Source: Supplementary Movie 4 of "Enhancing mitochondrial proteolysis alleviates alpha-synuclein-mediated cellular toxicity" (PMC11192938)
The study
The authors use split GFP, which fluoresces only when its two parts meet, to see proteins inside the mitochondrial matrix of living budding yeast, human cells and mouse tissue, and ask what happens to alpha-synuclein there.

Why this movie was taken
It is a comparison for movies of alpha-synuclein split GFP. Live yeast (Saccharomyces cerevisiae) carry split GFP on Grx5, a mitochondrial matrix protein, and are treated with CCCP, which the authors use to block import into mitochondria. The legend says the mitochondrial outer membrane is labelled with Tom70-mCherry. The frames show one panel in a black-red-yellow colour scale, presumably intensity; which channel it is is not labelled, though split GFP is likely. The legend gives 5 min intervals over 40 min; the file has 10 frames, so the exact end time is unsure. No clock or scale bar is visible.

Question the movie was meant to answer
What happens, if anything, to the Grx5 split-GFP signal in mitochondria over time in CCCP?

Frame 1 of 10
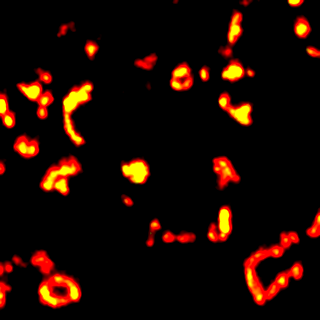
Mitochondria in these living yeast hold a pool of Grx5, a glutaredoxin that passes on iron-sulfur clusters in the matrix. Grx5 is made in the cytosol and threads through the TOM and TIM23 translocases; the membrane potential helps pull its presequence across the inner membrane, and collapsing that potential in isolated yeast mitochondria stops Grx5 import [PMC12004709]. The panel is best read as an overlay: the broad bodies are Tom70-mCherry on the outer membrane, and the bright cores inside them are matrix where the two GFP parts on Grx5 have met.

CCCP carries protons across the inner membrane and should collapse the potential, so new Grx5 should stop arriving. The cores should then follow the pool already inside: steady if the protein stays put, fading relative to Tom70 if it is degraded or lost. Bleaching, or matrix acidification quenching GFP, could also dim them.

At this first time point the matrix pool is plentiful. Mitochondria form long curved tubules, a large and a small closed loop, a long bent strand, a thin beaded arc and many compact bodies, some of which may be tubules cut by the focal plane or clustered together. The beading and short pieces could be early uncoupling stress or ordinary variation; one frame cannot tell. Grx5 differs widely between mitochondria with similar Tom70, probably through differences in expression, import or focus. The strongest cores saturate the scale, so modest early losses there could go unseen.

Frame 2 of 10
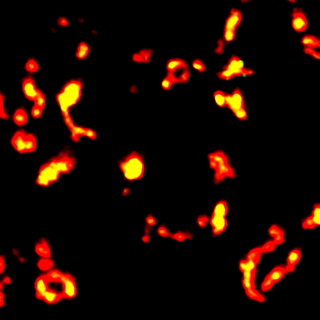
Over roughly five minutes in CCCP, most mitochondria keep their Grx5 pool while continuing to change shape. The large loop and the compact bodies have cores about as bright as before, so the matrix shows no general loss. That fits assembled Grx5 staying inside after import stops, but the interval is short, clipping can hide modest losses, and nothing here shows directly that import is blocked. The small loop is the exception: Grx5 fades along most of its ring and remains in patches and at one end, while its outer membrane stays bright. Matrix gathering into wider parts, a tilt through focus or local loss could each explain that.

The long bent strand now has a gap at its sharp bend, leaving two pieces. Dnm1-driven fission could do this, as could two touching tubules parting or the link leaving focus. Elsewhere, the thick-headed tubule's tail ends in a short side arm, and a forked mitochondrion has drawn into a compact body. These changes suggest that mitochondria remain mobile, probably along actin with ATP from glycolysis. Ordinary yeast mitochondria also remodel this quickly, so the changes cannot be credited to uncoupling alone.

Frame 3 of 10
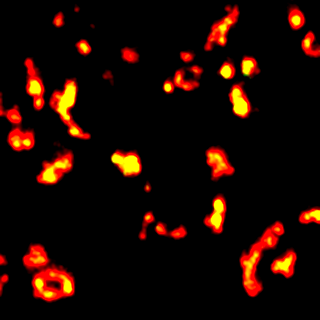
About ten minutes into CCCP, most mitochondria still hold their Grx5 pool while their shapes keep changing. Matrix cores persist in the large loop, though slightly weaker, and in most compact bodies. They stay weak in the small loop and shrink in the uppermost tubule, but both also changed shape, so spreading or defocus could explain this as well as protein loss.

The small loop has opened on one side, and its bright end now sits apart as a round body, consistent with fission or a touching neighbour moving away. Nearby, another forked mitochondrion and its neighbour have become two round bodies and a rod; either division or a lobe shifting between them would fit. Elsewhere, the shorter, jointed piece of the bent strand has contracted into a compact mass with a strong core, so the change is not simply fragmentation.

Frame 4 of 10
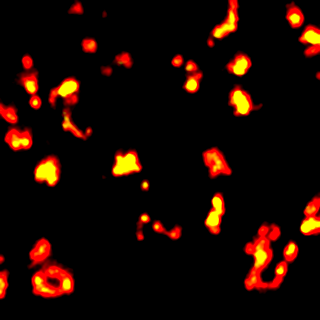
About fifteen minutes into CCCP, mitochondria still hold their Grx5, and compact bodies with strong cores are as common as before. Not all hold steady: Grx5 in the large loop and the body touching it has dimmed by about a quarter while their outer membranes stay bright, so either the loop has tilted in focus or some matrix signal has gone. The uppermost tubule, whose core had shrunk, shows how far focus can matter: it is bright again as it bends and thickens. With import presumably blocked, regained signal is better explained by matrix gathering or returning to focus than by new Grx5.

The bent strand's two pieces touch again. The compact body beside the long curved tubule has drawn out into a beaded chain, and a thin arc now links it to the tubule's lower end. This could be fusion, but inner-membrane fusion in yeast needs the potential CCCP should collapse, whereas outer-membrane fusion does not [PMC3500310], so contact, outer-membrane fusion or unfolding into focus is also plausible. Conversely, the large thick-headed mitochondrion has rounded up apart from its tail, consistent with fission or a link out of focus. The two round bodies noted earlier now appear as one, which weakens the case that they arose by lasting division.

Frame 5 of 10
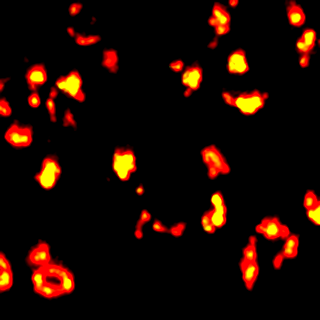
About twenty minutes into CCCP, the mitochondria still hold their Grx5. The large loop keeps its two strong matrix patches in the same places, and Grx5 in the loop and the body touching it has regained about a fifth of its signal. With import presumably blocked, new protein is an unlikely source, so at least part of the loop's earlier dimming was probably focus or tilt. The loop argues against the matrix pool draining away quickly, but its swings mean it cannot rule out a slow loss.

The network is still rearranging. The arc joining the long tubule to the beaded chain has gone, so that link was probably contact or a short-lived connection rather than stable fusion. The tubule itself now appears as a spindle-shaped piece and a separate compact body, which the chain touches. Fission would explain this, as would a connecting stretch leaving focus. Both pieces keep Grx5 cores, so separation did not empty the matrix. Meanwhile, the large oval mitochondrion near the former small loop has extended lobes on both sides, and a neighbouring pair of small bodies has gathered into one mass. Uncoupling has therefore not driven steady fragmentation.

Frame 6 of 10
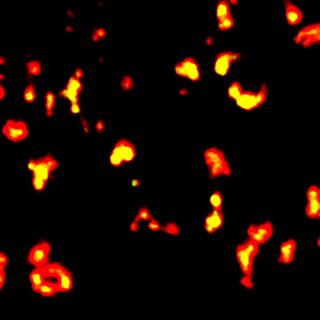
About twenty-five minutes into CCCP, mitochondria still hold Grx5 as they stretch and reconnect. The loop keeps its matrix patches, again arguing against rapid loss. Grx5 and outer membrane are both reduced across the field, and Tom70 falls more, so some mitochondria have probably left focus rather than lost matrix protein. The small body beside a bright compact mitochondrion shows its two signals displaced; it probably moved between exposures, so this offset is not evidence of Grx5 escaping.

A compact mitochondrion has drawn out into a beaded tubule with a faint tail, probably pulled or unfolded into focus. Grx5 remains strong in its thick parts, while the thin tail holds too little matrix to give much signal. One round body nearby has lost most of its core, but its outer-membrane signal shrank too, suggesting defocus rather than selective Grx5 loss.

The thin beaded arc, until now in two or three parts, forms one continuous chain, and the spindle touches the compact body from which it had separated. The spindle's gap was therefore probably not lasting fission, although contact does not prove that the matrices have fused. The other end of the old bent strand now lies apart as an oval body.

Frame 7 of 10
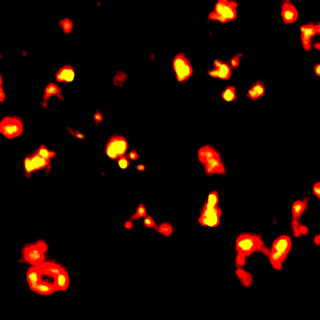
About thirty minutes into CCCP, mitochondria are still separating and regrouping, and Grx5 in view drops by about a fifth. Outer membrane in view falls by less than a tenth, so focus is unlikely to be the whole story, but the amount of Grx5 per Tom70 is still within its earlier range. The loop keeps its patches in place, yet they are dimmer while its outer membrane is unchanged. Slow loss, bleaching or quenching could do that, as could another tilt.

The U-shaped mitochondrion, described earlier as lobed, is now two separate bodies, both with Grx5 cores. Its bright middle is gone, and the two bodies together hold less than half the Grx5 and little more than half the outer membrane of the U. Much of it has therefore probably left the focal plane; Dnm1-driven fission is plausible but not shown.

The beaded tubule has probably drawn back into a compact, bright body, while its faint tail appears detached with a small core. The large two-lobed mitochondrion is now oval beside a new round body, which fits a lobe separating or a neighbour arriving. By contrast, the stacked pair of bodies has broadened into one mass.

Grx5 has dimmed in the body touching the loop as it became more lobed. The fading round body has now lost outer-membrane signal too, which strengthens the defocus explanation.

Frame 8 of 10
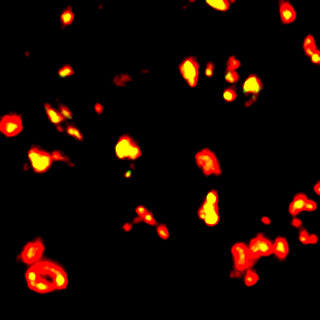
About thirty-five minutes into CCCP, matrix Grx5 is still being redistributed between mitochondria rather than lost overall. The loop again keeps its strong patches. The detached tail has a larger Grx5 core and brighter outer membrane, and the branched mitochondrion beside it has given way to two roughly parallel rods with strong cores. The bright body above them has shrunk in both signals. With import presumably blocked, these opposite changes fit mitochondria sliding through the focal plane or sharing matrix better than new Grx5 arriving.

The large oval mitochondrion and its small neighbours now form one lobed mass, probably by clustering; fusion cannot be told from contact here. In the lower cluster, the two separate bodies have joined into a chain with smaller, more dispersed cores. Spreading or defocus could explain that, but some local Grx5 loss cannot be excluded. The body touching the loop has become compact again without regaining a strong core, so its shape change alone does not explain the earlier dimming.

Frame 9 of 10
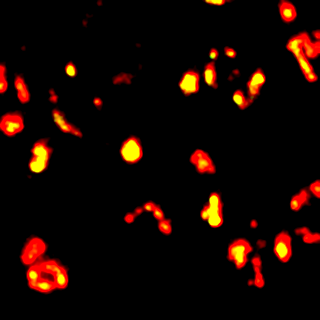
About forty minutes into CCCP, mitochondria still hold Grx5 and can spread it along extended tubules. At the far upper edge, a short beaded mitochondrion has given way to a long tubule with a nearly continuous core, meeting a second arm at its top. It probably unfolded, moved into focus or slid in from beyond the field. A matrix this long and filled argues against complete fragmentation and shows that emptying is not universal, although its Grx5 cannot be compared with the start.

In the lower cluster, the chain has separated, and two of its bodies now have larger, stronger cores. This makes spreading or defocus the better explanation for their earlier dimming than local loss. The thin strand left between them has outer-membrane signal but little Grx5, perhaps because it holds little matrix in focus.

The loop keeps its three patches at about the same strength. The body touching it still has bright outer membrane but only a weak core, so matrix moving out of focus or limited Grx5 loss there remains possible.

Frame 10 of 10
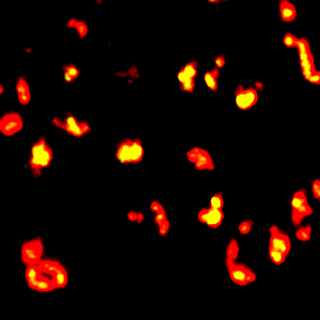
By the last frame, mitochondria still hold a substantial Grx5 pool, so the matrix has not emptied in CCCP, but some have clearly dimmed. The loop keeps its three patches, now smaller; over the movie it has lost about a third of its Grx5 signal while its outer membrane has not faded. The bilobed body near the left edge loses more than half its core in this interval with Tom70 unchanged, and the body touching the loop stays weak. The central compact body has lost only about a tenth, although clipping could hide more. Slow loss, bleaching, quenching or tilt remains possible.

Rearrangement continues in both directions. Two neighbouring mitochondria have gathered into one body with a large core, while the beaded arc has parted into a short pair and a rod. In the lower cluster, the Grx5-rich body and thin strand have given way to a curved form with a strong core at one end and a Grx5-poor arm, and the neighbouring oval's core is now split in two. Contact, division and focal shifts could all contribute.

The simplest reading is that most imported Grx5 is retained and turns over slowly. Reassembled split GFP hardly dissociates in other settings [PMC7714769], which may also help preserve the signal. Any much faster loss of alpha-synuclein signal under matched conditions would then be hard to blame on CCCP or bleaching alone.

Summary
Grx5 is made in the cytosol and imported into the mitochondrial matrix, where it passes on iron-sulfur clusters. Its import needs the inner-membrane potential [PMC12004709], which CCCP should collapse, so the signal should mainly follow Grx5 already inside. The panel is an overlay of Grx5 split GFP and Tom70-mCherry, with bright cores reporting matrix and the broader bodies outer membrane.

At the start, mitochondria form tubules, loops and compact bodies, many with strong cores. By about 10 min the small loop has dimmed and opened, and the long bent strand has separated into two pieces. The pieces touch again at about 15 min and part by 20 min; the thin beaded arc becomes one chain at about 25 min. Between about 20 and 30 min, Grx5 and outer membrane in view both fall, partly as mitochondria leave focus. From 30 to 40 min, lobes separate and cluster, and a long, filled tubule appears at the upper edge. Strong cores persist in many mitochondria to the last frame (40–45 min). The organelles therefore keep moving and reshaping while most of their matrix pool stays inside. Fission, fusion, contact and focal shifts cannot be fully separated.

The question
The Grx5 split-GFP signal is largely retained in CCCP, with at most a slow, partial decline. Summed displayed Grx5 falls by about a quarter over the movie, but Tom70 area in view falls by nearly a fifth, so Grx5 per Tom70 drops by only about 8%. The central compact body loses about a tenth, and the mitochondrion below the irregular body gets brighter. The large loop loses about a third of its Grx5 without losing Tom70, and the irregular body and the bilobed left body also end weaker. Slow loss, bleaching, quenching or tilt could explain those. The body touching the loop starts and ends weak and is brightest in between, so it shows no clear net loss.

The companion movies sharpen the contrast. In CCCP, the displayed alpha-synuclein split-GFP signal within mitochondria falls by about 90% by 15 min while Tom70 stays about constant; without CCCP it does not fall over 40 min. The alpha-synuclein signal starts much weaker and in few mitochondria, and display settings may differ, so rates should not be compared closely. Still, CCCP does not by itself extinguish split GFP in the matrix, which fits faster clearance of imported alpha-synuclein. Clipped intensities, one focal plane and no untreated Grx5 movie prevent exact measurement, and import block is not shown.

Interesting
1. Mitochondria rejoin or touch again under CCCP: the bent strand at about 15 min, the beaded arc by 25 min. In yeast, inner-membrane fusion needs potential but outer-membrane fusion does not [PMC3500310], so contact or outer-membrane fusion is more likely. Confidence is high for apposition, low for fusion. Photoactivate a matrix marker, follow its spread, and measure potential with a dye.

2. The large loop persists for the whole movie while the small one opens, and its strong patches keep their places as they slowly dim. Matrix may be held in wider segments, or the ring may tilt through focus. Its signal also rises again at 20–25 min, so focus contributes. Confidence is high for persistence, low for cause. Use z-stacks, electron microscopy and matrix FRAP.

3. Mitochondria differ persistently in Grx5: the irregular body right of centre has less than half the Grx5 per Tom70 of the mitochondrion below it at the start, and the gap widens. This could reflect expression differences between cells, unequal import before treatment, or depth. Confidence is moderate that the difference is real. Add cell outlines, unclipped z-stacks, and a second matrix protein for ratios.

